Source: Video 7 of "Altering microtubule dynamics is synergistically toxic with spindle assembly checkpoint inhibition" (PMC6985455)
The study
The authors screen small molecules for compounds that act selectively on human cells that are aneuploid or that missegregate chromosomes continually (chromosomal instability, CIN). They then follow up one compound, the Src kinase inhibitor SKI606 (bosutinib), and ask how it acts, including whether it affects microtubule dynamics in CIN and non-CIN cell lines.

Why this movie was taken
It is one of eight movies of four cell lines (RPE1, HCT116, HT29, SW620), each filmed with and without SKI606. This one shows SW620, a cancer cell line with CIN, without SKI606. The cells express EB3-GFP, which labels the plus-end tips of microtubules and is used to track their growth; the matching measurements were made in mitosis. Single greyscale panel, 16 frames, live imaging. Each frame is a maximum projection of a z-stack; the authors measured rates on individual z-planes, 20 microtubules per cell. Frame interval and scale are not given.

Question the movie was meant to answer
How do EB3-GFP-labelled microtubule plus ends move in an untreated SW620 cell, and how fast do they grow?

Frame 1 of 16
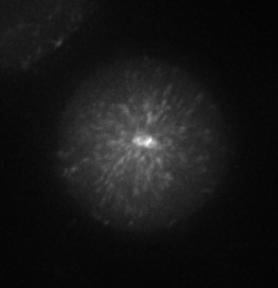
This SW620 cell is rounded and appears to be in mitosis, with its microtubules arranged as a single aster rather than an obvious two-poled spindle. EB3-GFP is concentrated in a compact, two-lobed focus near the cell centre, probably two centrosomes lying close together (lobe spacing about an eighth of the cell radius), and short streaks radiate from it in all directions, a few reaching the cell edge. Each streak is probably a comet: EB3 binds the freshly added, GTP-like tubulin cap at a growing plus end and falls off as that lattice matures, so it marks microtubules only while they grow. The pole is bright because many microtubules nucleate there, their young ends crowded together.

Unseparated poles most likely mean that the motor Eg5 was blocked. Companion movies of RPE1, HCT116 and HT29 cells and of SKI606-treated SW620 show the same single aster, and a related EB3 assay adds the Eg5 inhibitor dimethylenastron to hold cells in prometaphase without altering growth (PMC12373720). The background does not confirm this here, so early mitosis or an end-on spindle is not excluded. The dimmer neighbour, only partly in view, cannot be staged.

In other CIN cancer lines, abnormally fast mitotic plus-end growth has been linked to faulty kinetochore attachments and lagging chromosomes (PMC7808936). This untreated cell provides the baseline against which SKI606 is judged. One frame shows where ends are growing, but not yet how fast.

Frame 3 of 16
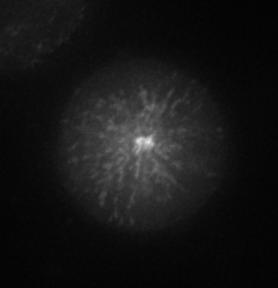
The aster's growing ends are moving outward while its centre stays put. From one frame to the next the EB3-GFP comets as a population shift away from the pole by roughly a fifteenth of the cell radius, in the projection, and many can still be matched in the following frame; the pole itself does not shift. One clear candidate lies on the side facing away from the neighbouring cell, where a short streak just off the pole in the intervening frame is followed by a longer one reaching farther out on the same line. This fits a plus end polymerizing outward, although a second microtubule following the same path would look similar. Other comets now lie near the cell edge on that side, so some ends probably grow most of the cell radius.

The central focus resolved briefly into two spots, which strengthens the two-centrosome reading, but they do not move apart. The persistent glow probably reflects continual nucleation there, with EB3 molecules exchanging rapidly. With comets this crowded, the identity of any one is uncertain, which is one reason to measure in single planes rather than in this projection.

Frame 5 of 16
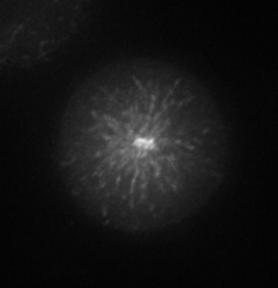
Individual plus ends are growing steadily outward. On the side of the aster opposite the long streak described earlier, two EB3-GFP comets, one following the other, advance along nearly the same radial line toward the cell edge over two successive steps, averaging roughly a twelfth of the cell radius per frame. Such steps fit sustained tubulin addition without a visible pause or catastrophe, though crossing comets could still be confused. They are slightly longer than the typical shift of the whole comet population, as expected if these ends lie close to the image plane while many others are tilted and look slower.

At the cell edge nearest the long streak, fewer comets remain than before. Some ends there probably stopped growing and lost EB3 on reaching the cortex, but shrinking microtubules are invisible with this marker.

The bright pole still shows no separation, so the aster stays monopolar in this view while new streaks keep appearing close to it. Without a time interval and scale, the steps suggest uniform growth but not a rate.

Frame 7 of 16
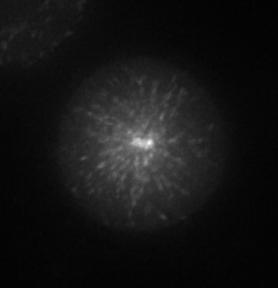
Plus ends are still growing outward at a similar pace, and some are now finishing their run near the cortex. On the flank of the aster at roughly a right angle to the neighbour's direction, one EB3-GFP comet advances along a radial line in two steps of about a tenth of the cell radius each, close to the pace noted before, and a comet behind it makes a similar step.

On the side away from the neighbour, another comet moves toward the edge with a shorter second step and a slightly oblique course. That microtubule may be slowing or bending near the cortex, but a path tilted in depth would also look shorter in projection. A pair of edge comets nearby fades over the interval, consistent with growth ending and EB3 leaving, although their fate afterwards cannot be seen.

The pole's two lobes vary in relative brightness but do not separate, so outgrowth continues from a stationary organizing centre.

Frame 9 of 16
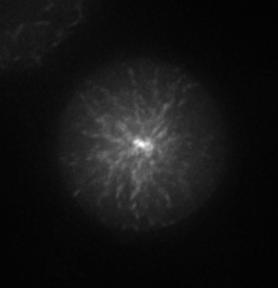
Plus-end growth continues from the same fixed centre, and some ends are now meeting the cortex. On the cell's flank, the comet tracked in the previous interval moves on by about a fifteenth and then a thirteenth of the cell radius, dimming at each step to well under half its brightness. Growth there is probably ending and the EB3-binding cap shrinking before the edge is reached, though the end could also be leaving the sampled planes.

On the side facing away from the neighbour, the obliquely moving comet seen earlier becomes a curved streak in the intervening frame, and now streaks there lie along the cell outline instead of pointing at it. The microtubules have probably been deflected by the cortex, with their ends still growing along it, because EB3 remains bound after the turn. Whether it is one end turning or several cannot be told.

Many growing ends now appear as somewhat longer streaks that join into radial lines. Longer comets can mean faster growth, and comet length scales with growth rate in mitotic cells (PMC13322201), but the comets' outward shift per frame has not changed. Ends overlapping on nearby tracks are the likelier explanation, so I would not read this as acceleration.

The pole's brighter lobe has switched sides without the lobes separating, so this view still shows no bipolar spindle forming.

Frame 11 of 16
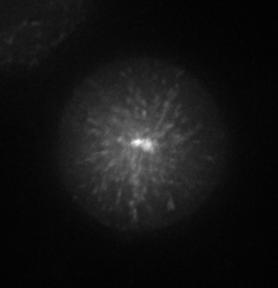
Growing ends keep streaming out of the unmoved pole, and one run now finishes at the cortex. On the flank of the aster, a bright EB3-GFP comet lying against the cell edge makes one short move, partly along the edge, while losing about half its brightness, and then stays put as a faint spot. That fits a microtubule that has stopped adding tubulin on reaching the cortex, so its GTP-like cap, and EB3 with it, is lost. Movement out of the sampled planes is less likely but not excluded.

Elsewhere, comets reappear along the same few radial lines, most clearly on the flank at roughly a right angle to the neighbour's direction and in a column running from the pole toward the side away from the neighbour. Probably several microtubules share these paths, perhaps bundled, with new ends following older ones. This makes identities uncertain, so I would not take a growth step from them.

The streaks are slightly shorter than before, but the population of comets still shifts outward by the same distance per frame, so growth has not slowed. The two lobes resolve again at about the same spacing, on an axis tilted slightly from its earlier direction, with no sign of pole separation.

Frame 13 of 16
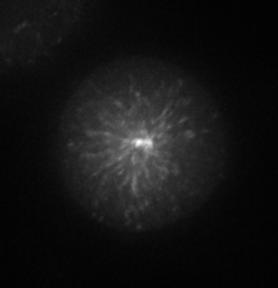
Plus-end growth continues, with some runs finishing near the cortex while fresh ends fill the tracks behind them. In the column described earlier, the outermost EB3-GFP comet advances to the cell edge over two steps, the second shorter, and ends as a small spot. Closer to the pole on this line, the tip of a streak also moves outward, probably another microtubule following the same path.

The cleanest growing end so far lies on the flank at roughly a right angle to the neighbour's direction, where one compact comet moves away from the pole in two equal steps of about an eleventh of the cell radius, with little change in brightness.

On another flank, a broad comet shrinks to a compact spot, moves little and then nearly disappears before reaching the cell outline. Its microtubule may have met the cortex above or below the cell's widest plane, or may have undergone catastrophe in the cytoplasm; the projection cannot separate these.

Long radial streaks are prominent again around the pole while the outward step is unchanged, so ends overlapping along shared directions look likelier than faster growth. The two lobes keep their spacing, so the aster remains monopolar in this view.

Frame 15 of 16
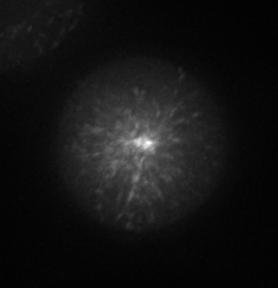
Plus ends keep growing at the same steady pace. On the flank of the aster at roughly a right angle to the neighbour's direction, the comet followed in the previous interval advances along the same radial line in two more steps of about a twelfth of the cell radius. This one end has therefore grown over roughly a third of the cell radius in four frames with little change in pace or brightness, which fits uninterrupted polymerization. On the same flank, an outer comet takes a similar first step and then only about half that on reaching the cell edge, with a second comet close behind it. The leading end is probably being stalled or deflected by the cortex, though tilt in depth could also shorten its path.

The column from the pole now leans to a new angle, with another streak diverging beside it. The microtubules there are therefore probably several separate ones, or they swing sideways, rather than forming one fixed bundle.

The pole's lobes blur together and again vary in brightness, but do not separate. Growth therefore continues without visible progress toward a bipolar spindle.

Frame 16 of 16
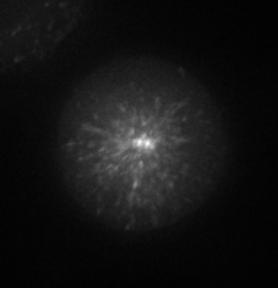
The aster ends the movie as it began, sending growing plus ends outward from a centre that has not split. In the column on the side away from the neighbour, a bright EB3-GFP comet advances about a fourteenth of the cell radius, close to the pace of the comet population as a whole. The column now breaks into several separate spots at different distances from the pole, so it holds successive growing ends along nearly one direction, though these frames cannot show whether their microtubules are bundled.

The long-followed comet on the flank now takes a shorter step and drops to about half its brightness while still about a fifth of a cell radius short of the outline. Its growth may be ending in the cytoplasm, or it may be tilting out of the sampled planes. At the cell edge farther round, only one spot remains where two comets followed each other a frame ago. The leading end has probably stopped at the cortex, with the follower reaching the same place or one of the two losing its EB3-binding cap.

The pole's two lobes are sharp again at unchanged spacing, which fits two unseparated centrosomes, most likely held together by an Eg5 block. Across the movie, trackable ends grow at similar pace until near the cortex, but an absolute rate needs the frame interval, scale and single-plane tracks.

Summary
This rounded SW620 cell, probably mitotic, maintains a radial microtubule aster by continually growing new plus ends from a fixed centre. EB3-GFP binds the recently added tubulin cap, so each comet marks growth and disappears when growth stops; shrinkage is invisible. From frame 1 to frame 16 the bright focus, probably two centrosomes, stays near the cell centre. Its lobes resolve intermittently (clearly in frame 16) and stay about an eighth of the cell radius apart, so no bipolar spindle appears in this view.

Comets advance outward at an even pace throughout: the comet population shifts by about the same distance in all fifteen frame-to-frame steps. Near the cortex some slow, stall or dim (frames 5–7, 9–13 and 13–16), probably as growth ends and the cap is lost, while others turn and lie along the cell edge (frames 7–9). New streaks keep appearing near the pole, and the aster persists while its growing ends turn over. Streaks look longer around frame 9 and again near frame 13, but the step per frame does not increase, so this is overlap rather than acceleration. Times are frame numbers because the interval is not given.

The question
The movie answers the question partly. It shows how the ends move: outward from the pole along roughly radial paths, at a fairly even pace until near the cortex. The whole population shifts by about one-fifteenth of the cell radius per frame in projection, and the best single tracks cover about one-eleventh to one-thirteenth, probably because they lie closer to the image plane. At those paces an end would need roughly 11 to 15 frames to cross from pole to cortex. The two longest tracks, in frames 5–9 and 11–15, each cover about a third of the radius; no single comet was followed the whole way.

The absolute rate cannot be obtained without the frame interval and scale. Crowding makes identities uncertain, and projection shortens tilted paths, so these few tracks do not replace the single-plane measurements. This untreated cell alone cannot show an effect of SKI606 or CIN.

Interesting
1. The pole stays two-lobed and unseparated throughout. An Eg5 block is the likeliest cause: companion movies of RPE1, HCT116 and HT29 cells and of SKI606-treated SW620 also show single asters, and a related EB3 assay uses an Eg5 inhibitor to hold cells in prometaphase (PMC12373720). I am confident of the appearance and fairly confident of the cause, which this movie does not report. Centrosome and DNA markers and inhibitor washout would test it.

2. Comets recur along a column running from the pole toward the side away from the neighbour (frames 5, 9, 13 and 16), although its angle shifts. Several microtubules may be bundled, perhaps as fibres directed at chromosomes, or may simply overlap in depth. My confidence in recurrence is moderate; in bundling, low. Labelled tubulin and kinetochores, imaged in single planes, would test it.

3. Ends meet the cortex in different ways. Some comets dim and stop at the edge (frames 9–11), while in frames 7–9 streaks lie along the outline, as if microtubules bend and keep growing beside the cortex. Loss from the sampled planes could imitate the first but not easily the second. My confidence is moderate. Tubulin and membrane labels with faster volumetric imaging would show whether these ends pause, shrink or turn; disrupting cortical actin or dynein would test the cortex's role.

